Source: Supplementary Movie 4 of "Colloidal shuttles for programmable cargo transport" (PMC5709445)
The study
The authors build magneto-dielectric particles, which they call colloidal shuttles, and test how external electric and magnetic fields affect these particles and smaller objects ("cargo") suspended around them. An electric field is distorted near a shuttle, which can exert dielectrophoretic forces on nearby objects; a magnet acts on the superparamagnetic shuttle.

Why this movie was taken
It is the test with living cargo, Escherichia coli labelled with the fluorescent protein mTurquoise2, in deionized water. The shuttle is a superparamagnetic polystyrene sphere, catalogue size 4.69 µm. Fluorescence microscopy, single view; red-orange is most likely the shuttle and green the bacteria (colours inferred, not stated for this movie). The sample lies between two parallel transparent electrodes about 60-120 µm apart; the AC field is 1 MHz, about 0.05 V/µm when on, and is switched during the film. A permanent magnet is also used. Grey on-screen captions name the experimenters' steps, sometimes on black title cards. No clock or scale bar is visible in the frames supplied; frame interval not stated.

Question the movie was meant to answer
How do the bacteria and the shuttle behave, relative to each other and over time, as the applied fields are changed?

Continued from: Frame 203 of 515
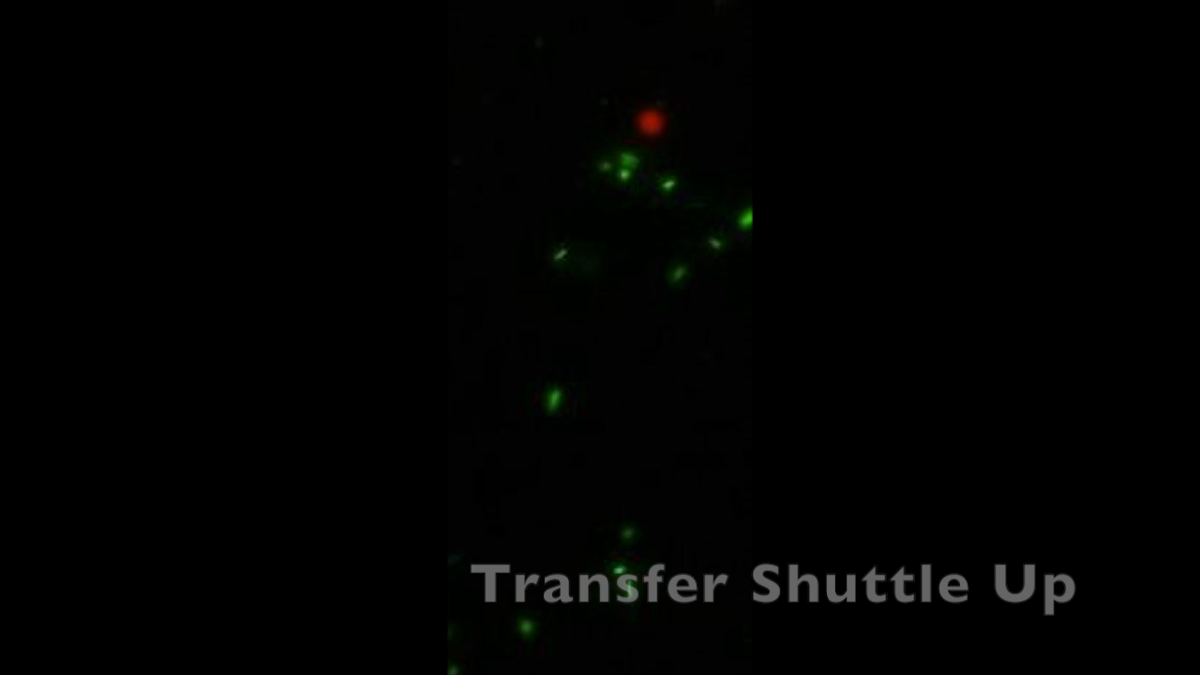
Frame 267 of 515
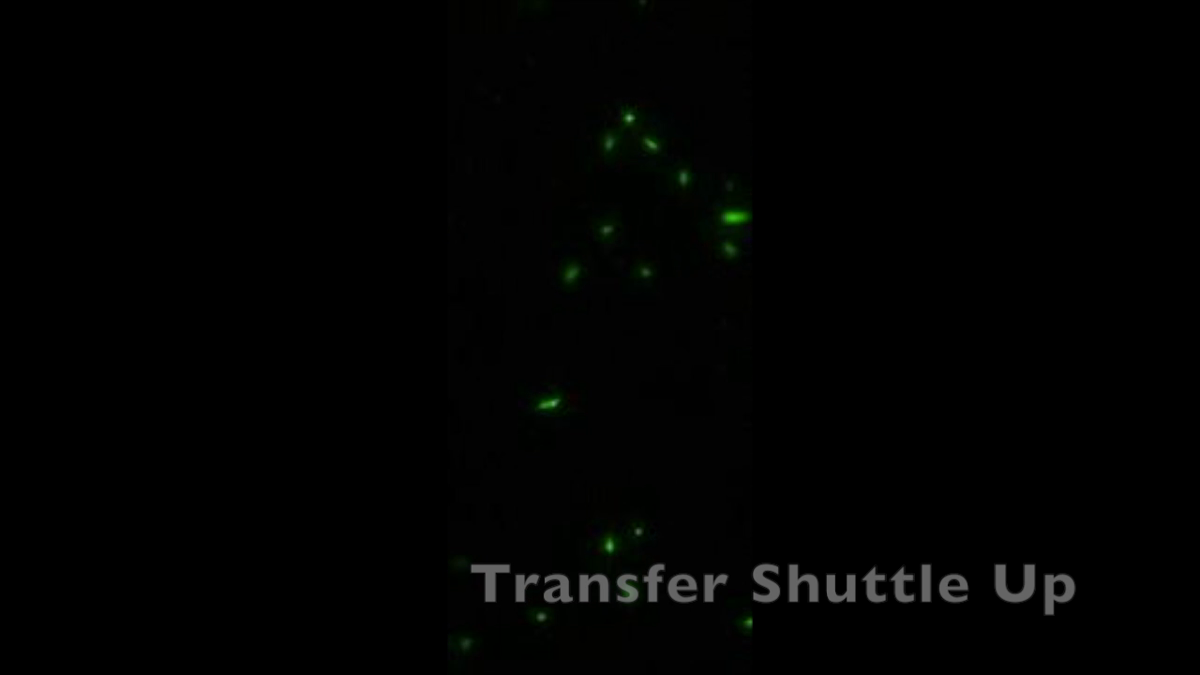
The magnet now pulls the shuttle away alone, which is the test I was waiting for: transport still works, but the bacteria no longer come along. The shuttle covers more than four of its own diameters at a fairly even pace and leaves the view, while its gap to the nearest cell widens severalfold. This fits magnetic drive without a dielectrophoretic hold, and the AC field is most likely still off.

The nearest cell first follows by roughly a diameter, then stops as the shuttle recedes, as expected of brief wake drag rather than adhesion. A very faint spot keeps rough pace beside the shuttle, possibly a defocused cell, so I cannot say that nothing follows it.

The remaining cells keep tumbling independently. The isolated rod turns from lengthwise to crosswise almost in place, and a blurred cell sharpens, probably by drifting in depth. The distant pair draws closer without joining, supporting random wandering over steady separation.

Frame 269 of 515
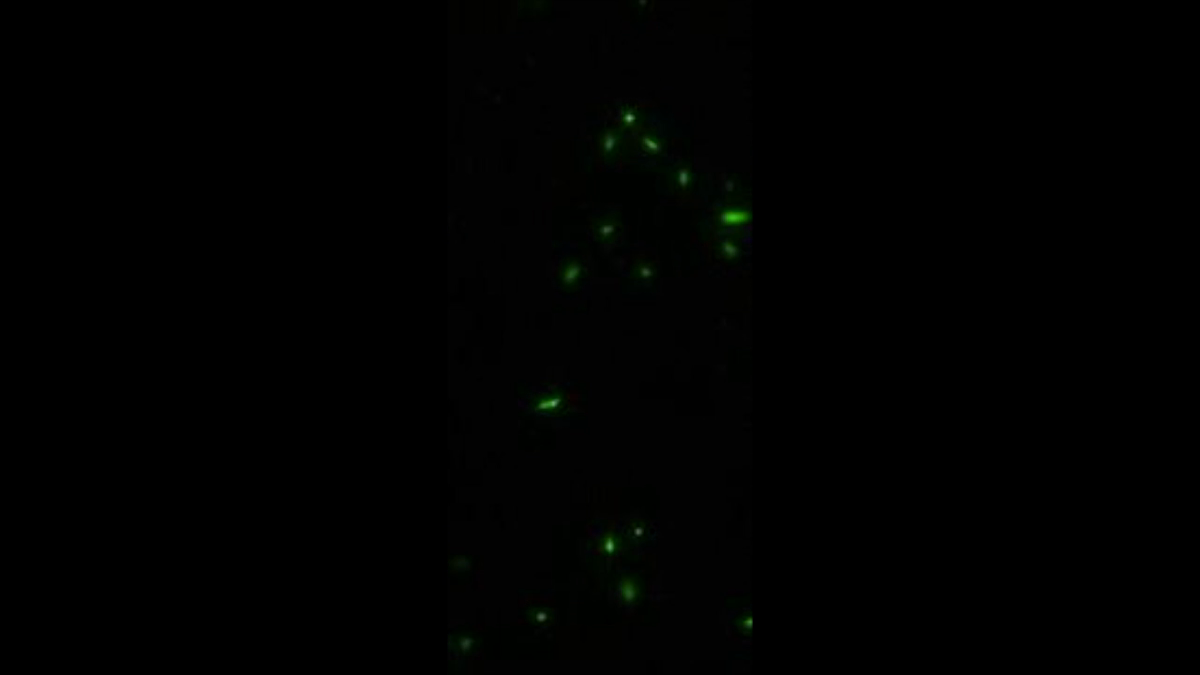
The bacteria show no measurable change: every cell keeps both its position and its orientation, and the shuttle stays out of view. Free micrometre-sized cells should keep jittering thermally, so this shared stillness, together with the fading caption, most likely reflects a held image. It is not evidence that the cells have stuck to the electrode or stopped moving.

What the scene does preserve is the outcome of the shuttle's solo trip. The cells remain scattered, some lying as rods at differing angles and others appearing as compact points, with no common alignment, which fits the AC field still being off. One more free cell becomes clear as the caption disappears; it was already there, so it is not a new arrival. With no shuttle in view, nothing here can test renewed capture.

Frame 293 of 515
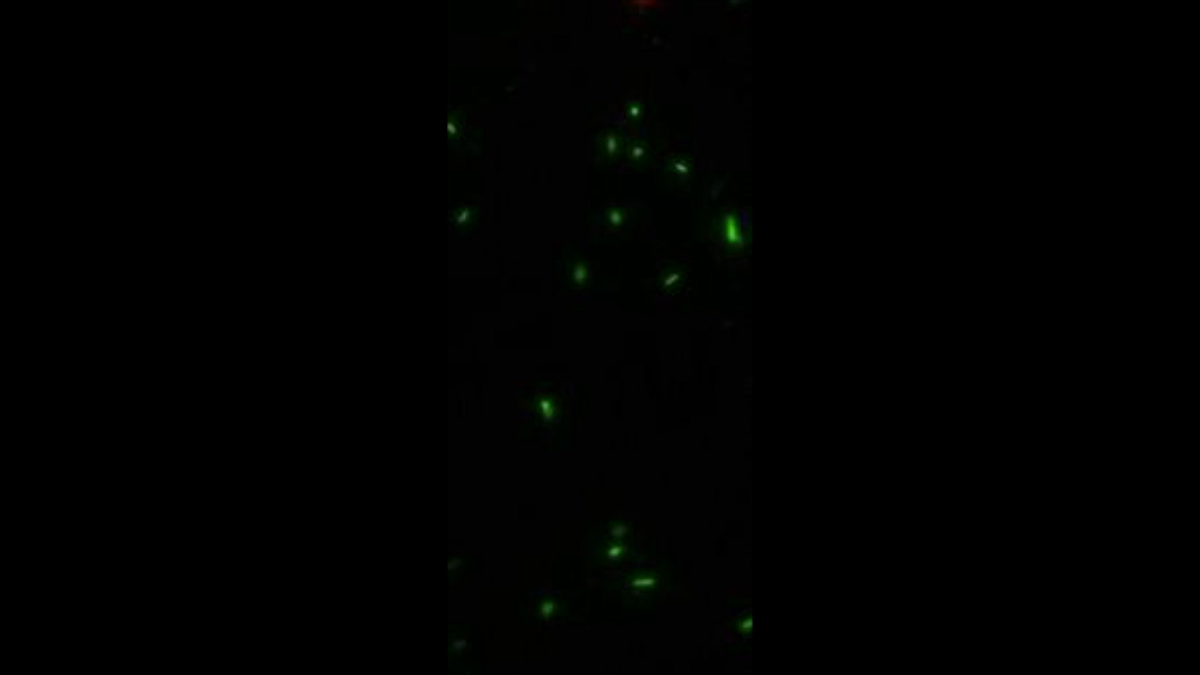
The bacteria are jittering and tumbling independently again, which confirms that their stillness in the last note was a held image and not sticking. Their long axes turn through different angles: the isolated rod swings gradually from crosswise to nearly lengthwise, one cell in the group ahead of it shrinks from a rod to a point, and another opens into an oblique rod. With no shared end-on alignment, the AC field is most likely still off. Most wander by less than a shuttle diameter, and two more drift in at the side.

The longest, brightest cell turns roughly a quarter circle, fairly steadily, until its smaller neighbour can no longer be resolved from it. They may overlap or touch; nothing here shows fusion or capture.

Late in the interval a sliver of shuttle signal reappears at the edge it left by. The magnet has probably been turned to bring the same sphere back, though another shuttle is possible. Too little of it shows to judge whether it carries cells.

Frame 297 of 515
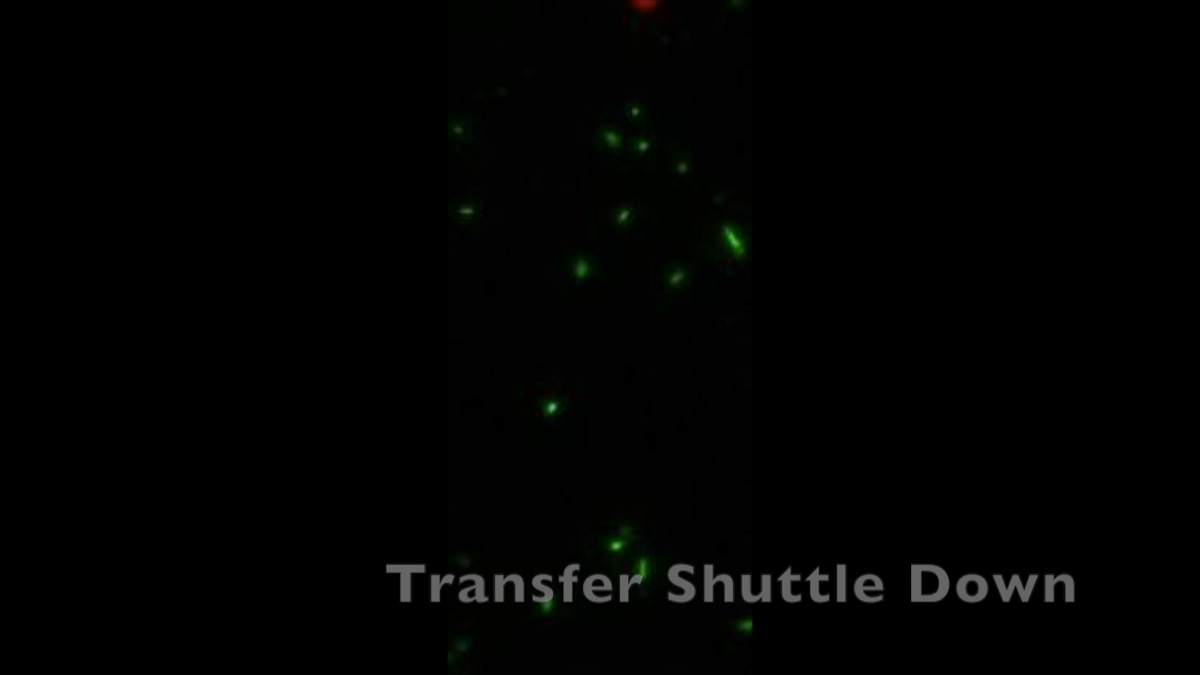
The magnet is probably starting to draw the shuttle back among the bacteria. More of the sphere emerges at the edge where it left, advancing by perhaps a quarter of its diameter in the direction the caption announces. Its visible rim carries no clear mTurquoise2-filled cell, but most of the sphere is still hidden, so it cannot yet be called empty.

The bacteria continue to tumble without a common direction, so the AC field most likely remains off. The isolated rod and one cell nearer the shuttle shrink to points as another compact cell opens into an oblique rod, whereas a restored field should stand them all end-on. A rod far from the shuttle turns about a quarter circle, and displacements stay below roughly one shuttle diameter with no shared flow. A faint cell ahead of the shuttle hardly moves and is not pulled in.

All of this appears in one step after a held image, so no speed can be read from it.

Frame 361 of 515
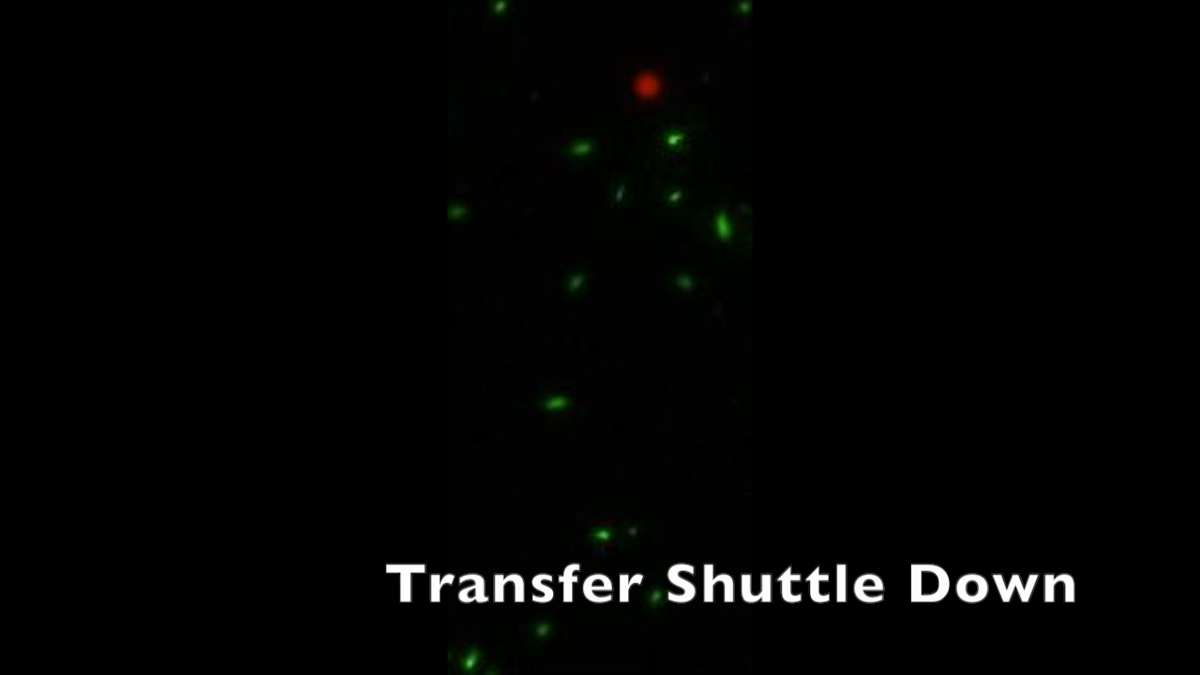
The magnet brings the shuttle back among the bacteria, and the sphere is now fully visible with no bright mTurquoise2-filled cell at its rim, so it returns apparently empty. It advances steadily by about three of its diameters, as expected for magnetic pull balanced by drag, though at less than half the pace of the first loaded run. With its cargo gone, the slower pace most likely means a weaker magnetic pull.

The AC field is probably still off. The isolated cell ahead lies down from a point into a rod and stays crosswise, while the longest cell swings through very different angles. The cell nearest the shuttle ends about two diameters from its centre, overlapping a neighbour. It and another cell ahead shift roughly one diameter in the shuttle's direction, perhaps nudged by displaced water, but others go sideways or back, so random wandering is equally plausible. None docks, but none has been close enough to test capture.

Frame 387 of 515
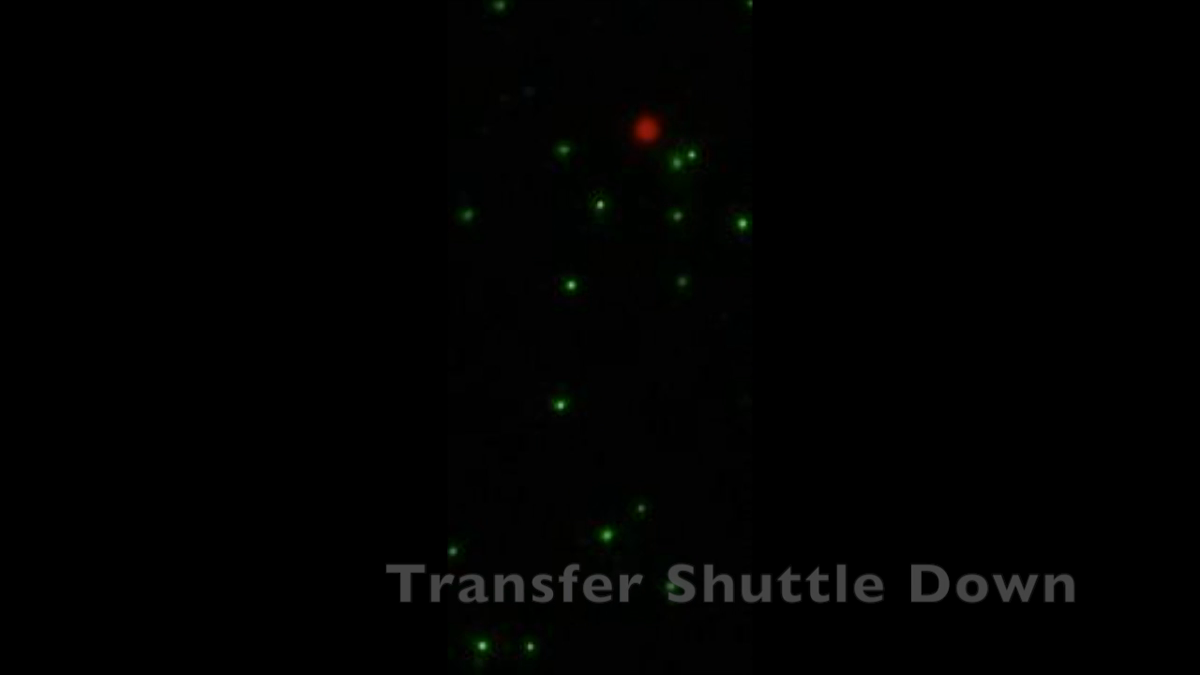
The AC field has most likely just come back on. The bacteria tumble in unrelated directions through most of the interval, then almost all the resolved cells shrink to compact points within one short step and stay that way. Even the longest cell, previously an extended rod, becomes a point; if it was two overlapping cells, they may now be stacked along the field. Independent tumbling or a focus shift cannot easily explain such a shared change, which fits induced dipoles turning the rods end-on between the electrodes. This strongly supports my earlier reading of rods as field off.

The shuttle keeps advancing, about one and a half diameters in all, still empty. The overlapping pair ahead of it separates into two cells, now a little under two diameters from its centre. Their gap to the shuttle closes mainly because the sphere approaches, so dielectrophoretic pull is not yet shown. With trap and cells both ready, recapture can now be tested.

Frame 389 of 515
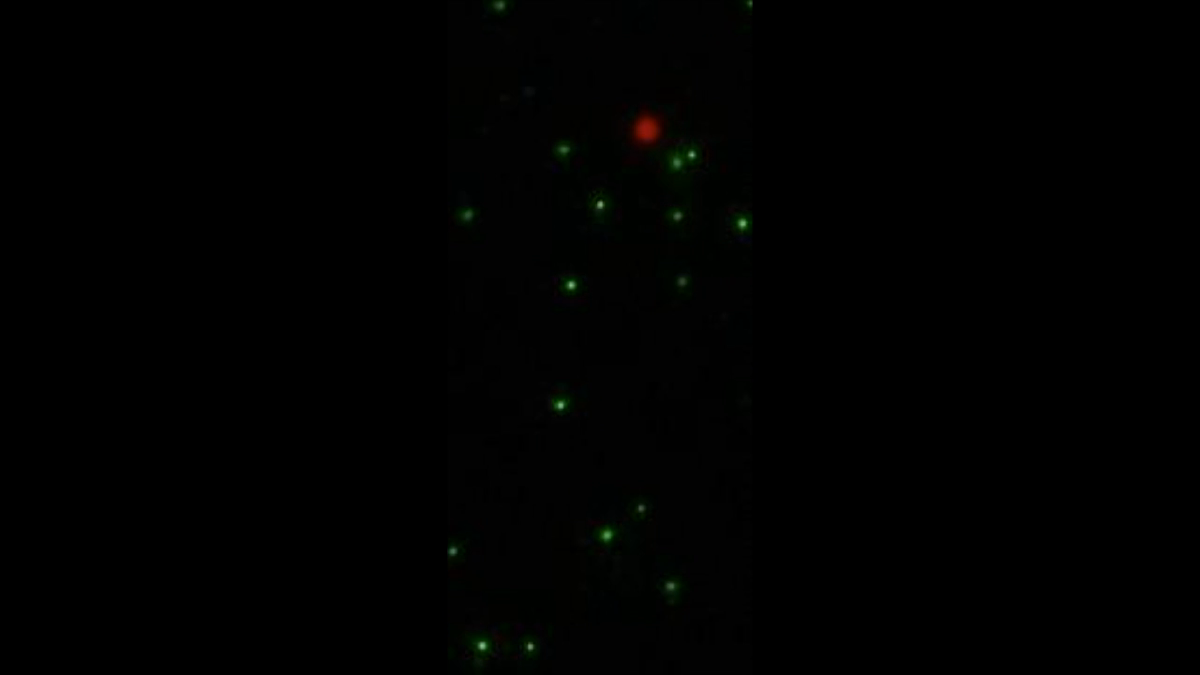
The bacteria and shuttle show no measurable change: every cell keeps its place, and the sphere stays put with no bright mTurquoise2-filled cell at its rim. Even cells held end-on by a field should still jitter thermally, so this complete stillness, as the caption disappears, most likely reflects another held image. It says nothing about trap strength, sticking or loss of magnetic pull.

The preserved state still fits the AC field having just come on. Essentially all resolved cells are compact points, including one now clear of the caption, unlike the mixed rods and points seen while the field was probably off. The two cells nearest the shuttle remain a little under two diameters from its centre. Because dielectrophoretic attraction falls steeply with distance, they are the likeliest to be recaptured, but no inward pull has been seen yet.

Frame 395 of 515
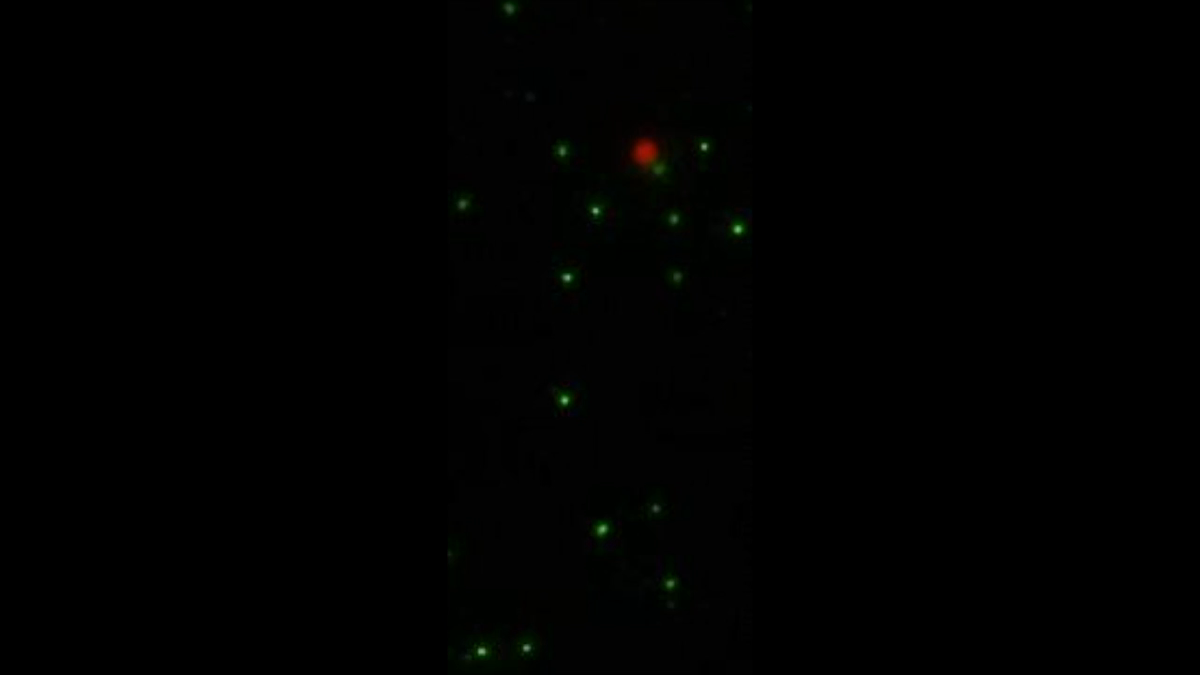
The shuttle appears to be recapturing a bacterium, the first sign of inward pull since the AC field probably came back on. The nearer of the two closest cells goes from a little under two shuttle diameters from the sphere's centre to the rim. The sphere's advance of nearly one diameter closes part of that gap, but the cell also moves sideways by about 0.7 diameter toward the sphere's path and finally back toward the oncoming sphere. Pushing or displaced water would not do that, whereas dielectrophoresis should pull increasingly hard close to the sphere. Its first hop is longer than nearly all the steps of the freely jittering cells, although a chance Brownian approach is still possible. The cell's softer signal suggests that it is changing depth, perhaps heading above or below the sphere's midplane, so contact awaits joint movement.

Its former neighbour moves the other way, quickly at first, away from both cell and shuttle. Side-by-side, end-on dipoles should repel, which may also have nudged the first cell inward; this makes the side-by-side dipole attraction I suggested in an earlier note unlikely. Other resolved cells stay compact and shift little, consistent with a field that aligns cells throughout but captures only nearby ones.

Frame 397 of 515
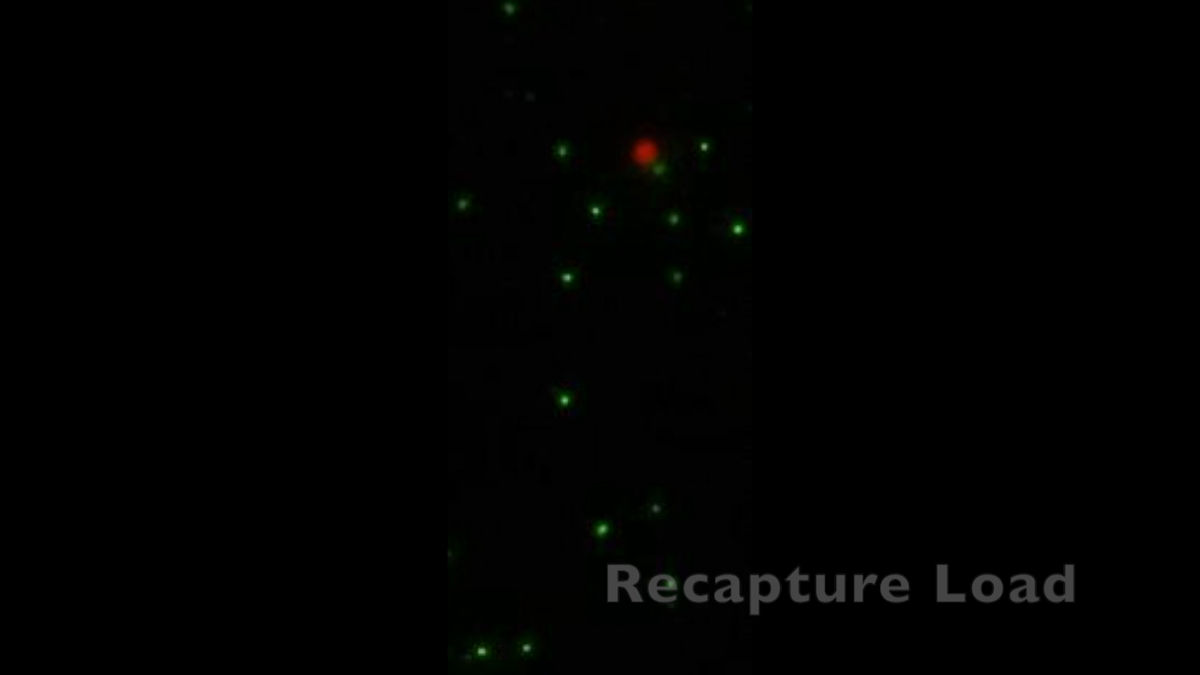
The bacteria and shuttle show no measurable change. The newly arrived cell stays at the sphere's rim, and every other cell keeps its place and its compact shape. Micrometre-sized cells should still jitter thermally even when a field holds them end-on, so this complete stillness as a new caption appears most likely reflects another held image. It therefore says nothing about how firmly the cell is held.

The "Recapture Load" caption agrees with my reading that the AC field is back on and the dielectrophoretic trap active, but it names the experimenters' step and does not prove attachment. Only one cell is at the rim so far. The next nearest lie roughly two or more shuttle diameters from the sphere's centre, where attraction should be much weaker. The useful test is whether the rim cell keeps its contact, and whether others join it, once motion resumes.

